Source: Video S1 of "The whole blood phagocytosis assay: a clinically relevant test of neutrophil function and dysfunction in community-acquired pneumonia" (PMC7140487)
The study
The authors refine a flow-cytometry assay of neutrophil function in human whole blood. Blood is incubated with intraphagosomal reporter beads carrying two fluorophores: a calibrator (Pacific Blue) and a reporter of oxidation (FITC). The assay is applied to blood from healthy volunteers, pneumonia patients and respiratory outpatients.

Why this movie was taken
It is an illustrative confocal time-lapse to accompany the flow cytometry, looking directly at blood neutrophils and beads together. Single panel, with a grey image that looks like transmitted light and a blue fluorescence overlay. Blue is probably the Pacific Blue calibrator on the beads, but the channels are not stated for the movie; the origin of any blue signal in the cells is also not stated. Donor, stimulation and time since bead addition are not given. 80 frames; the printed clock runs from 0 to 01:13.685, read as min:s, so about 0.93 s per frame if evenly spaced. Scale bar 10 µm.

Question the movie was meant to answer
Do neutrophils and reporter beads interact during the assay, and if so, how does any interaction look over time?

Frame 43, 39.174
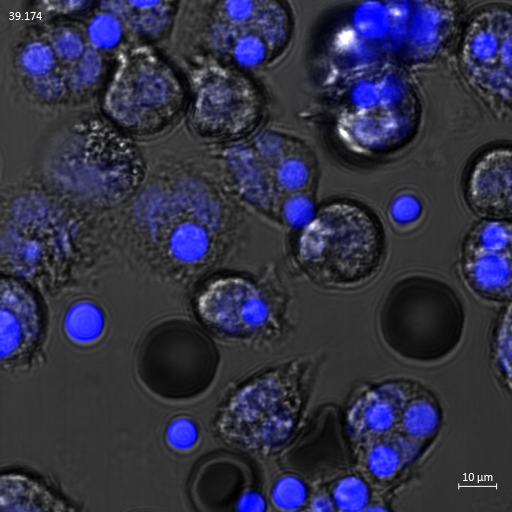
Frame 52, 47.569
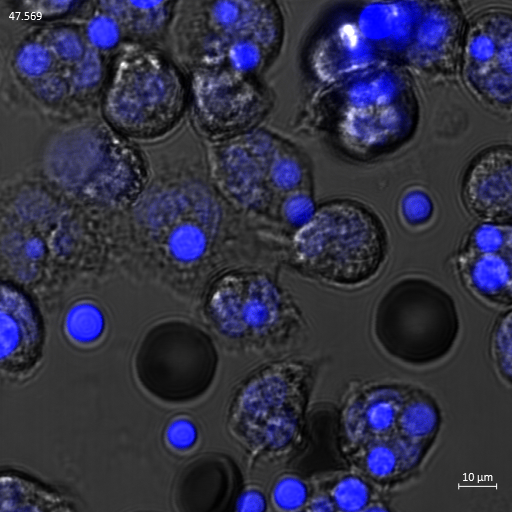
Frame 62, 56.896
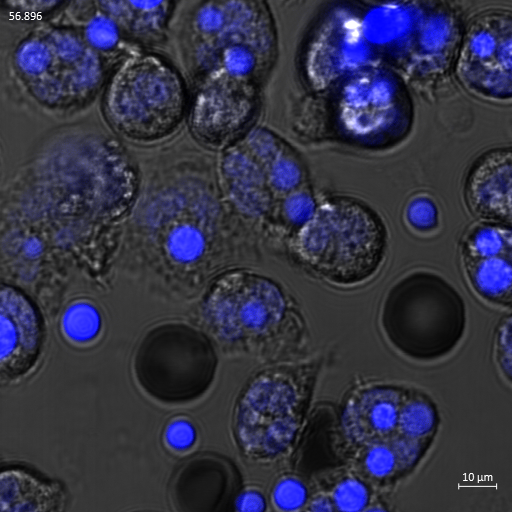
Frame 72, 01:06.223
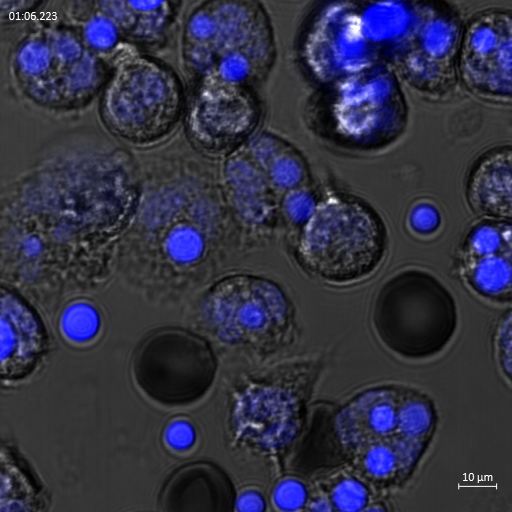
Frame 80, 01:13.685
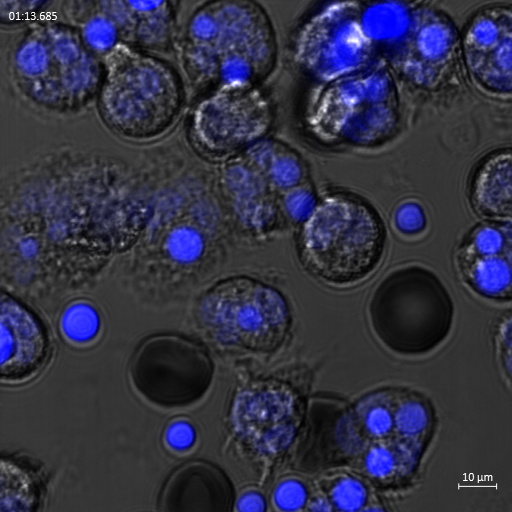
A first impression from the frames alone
Two beads of one loaded cell part ways, and the lower one becomes wedged against a bead-free neighbour. Seen: early on, the loaded cell's two beads lie about 1.3 bead widths apart. From about frame 50 the upper bead moves sideways with the cell and becomes dimmer and smaller. The lower bead lags, sits at the cell's edge in the notch of the bead-free cell, and stays bright. By the end they are nearly two bead widths apart by eye. Inference: the beads are in separate compartments, and the lower one may be anchored, incompletely enclosed, or on its way to being expelled or handed over. Earlier notes stressed that no transfer occurred and did not follow the diverging pair. Simple body rotation or a height change could look the same.

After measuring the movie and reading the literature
Two swallowed beads shift as their cell turns
One white blood cell holding two beads turns and shifts sideways while a neighbour presses on it, and its beads drift about 2 µm further apart; nothing seen shows the lower bead being expelled or passed on, and one other cell in the same field rearranges its beads by a larger amount.

Two things cannot be tested in this movie: whether the lower bead is exposed at the cell surface, and what moves the beads. There is one event in one cell and no second movie.

A neutrophil at the top edge holds two beads, and a bead-free neutrophil comes to press on it from below. The first reader saw the beads part, with the lower one lagging and wedged against the neighbour, and thought of anchoring, expulsion or hand-over.

The parting is real but modest: 11.9 µm at frame 41, 13.8 µm at frame 80. Refits with the clipped upper bead's radius fixed agree, and show a similar gain before contact, which begins by frame 41. The lower bead was already about 1 µm from the cell edge.

Who moved? The faint blue lobes, probably nucleus since the paper's stills used Hoechst, and the right rim serve as references. From frame 41 to 80 the lower bead stayed within about 0.4-3 µm of the nucleus's motion, while the upper bead ran 3-6 µm ahead. From frame 31 to 61 the lower bead did lag, by 2-3 µm, as the reader said. In that interval the lobes turned about 32° and the bead axis 34°, so turning of the cell's contents predicts both the lead and the lag.

Turning in the plane adds no distance, and over frames 41-80 the lobes turned less than the beads. Some internal rearrangement, or a push from the neighbour, is needed. Tilt alone falls short (at most 12.8 µm against 13.8) if the optical section is thin.

Is such rearrangement usual here? Of four other bead pairs, two, both in one three-bead cell, changed by more than 4 µm over the movie, and over frames 41-80 one changed more than our pair. Those closed rather than widened. Phagosomes in macrophages move about 2 µm/min.

The brightness contrast is weak evidence. The upper bead dimmed 16%, as several beads elsewhere did; the lower was clipped for much of the movie but is the brighter at the end, and its section shrank more.

No expulsion or transfer occurred by frame 80. In published shuttling, cargo relocates toward the recipient and crosses; neither is seen. Bright material beside the bead could be a grip or refraction.

The source text, Fig. 1, Figs S1-S2 and the movie page do not mention the event. I judge it ordinary cell movement with phagosome rearrangement, about 75% likely; little is new.

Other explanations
1. Tilt or height change alone: about 5%. FOR: section radii shrink. AGAINST: tilt would need a starting height difference of 10.0 µm at f1 or 7.1 µm at f41; visible sections allow at most 10.7 and 12.8 µm true distance even with an upper bead radius of 18.5 px, against 13.8 µm at f80. This assumes a thin optical section, which is unstated. The cruder one-radius-each bound excludes tilt from f1 only, not from f41. Tilt may contribute.
2. Lower bead held by the neighbour: about 10%. FOR: it sits at the contact, lags 2-3 µm at f31-61, and bright material lies beside it at f51-61 and below it at f76-80. AGAINST: it still moved 6.7 µm over f41-80, nearly with the nucleus, and the lag is what rotation predicts. Bright spots may be refraction.
3. Incompletely enclosed, being expelled or handed over: about 5%. FOR: peripheral place. AGAINST: 0 transfers and 0 expulsions by f80; over f41-80 it does not approach the neighbour relative to the nucleus (0.1 µm down). Exposure untested.
4. Neighbour pushes the cell and deforms it: overlaps with the best reading; timing fits f41-80 but not the earlier gain.
5. Tracking artefact: about 2%; free-bead pair 38.9-39.8 µm, refits agree.

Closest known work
PMC5719076 (opened, passages), the nearest: phagosomes in macrophages move at about 2 µm/min relative to the nucleus. Same: phagosomes change place in the cell. Differs: macrophages and smaller beads; here the separation grows 1.9 µm in 36 s, about 3 µm/min, with whole-cell movement. What is left as new: nothing beyond one example in a human neutrophil.
PMC6746390 (opened, passages): neutrophil-to-macrophage shuttling through a tethered contact, with spore relocation toward the recipient, and neutrophil-to-neutrophil drop-off and re-uptake. Same: a loaded phagocyte touching another. Differs: no relocation toward the neighbour and no transfer here.
PMC3430864 (not opened, abstract): expulsion of yeast from macrophages; none seen here.
One search for neighbouring phagocytes competing for a particle found nothing relevant, which is not proof of absence.

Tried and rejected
Automatic lobe tracking drifted onto the central nucleus and was discarded; replaced by hand marks at eight frames, with local refinement up to about 5 px off the lobe centres and a 3 px error test. Right-rim detection failed on some rows at f61-80 (values above 285 px were jumps to another edge); the modal rows were used. Brightness of clipped beads was not used as evidence of stability. The neighbour's edge under the bead after f41 was too confused to measure exposure. My first statement that the lower bead simply stayed with the nucleus was too strong for f31-61 and is narrowed.

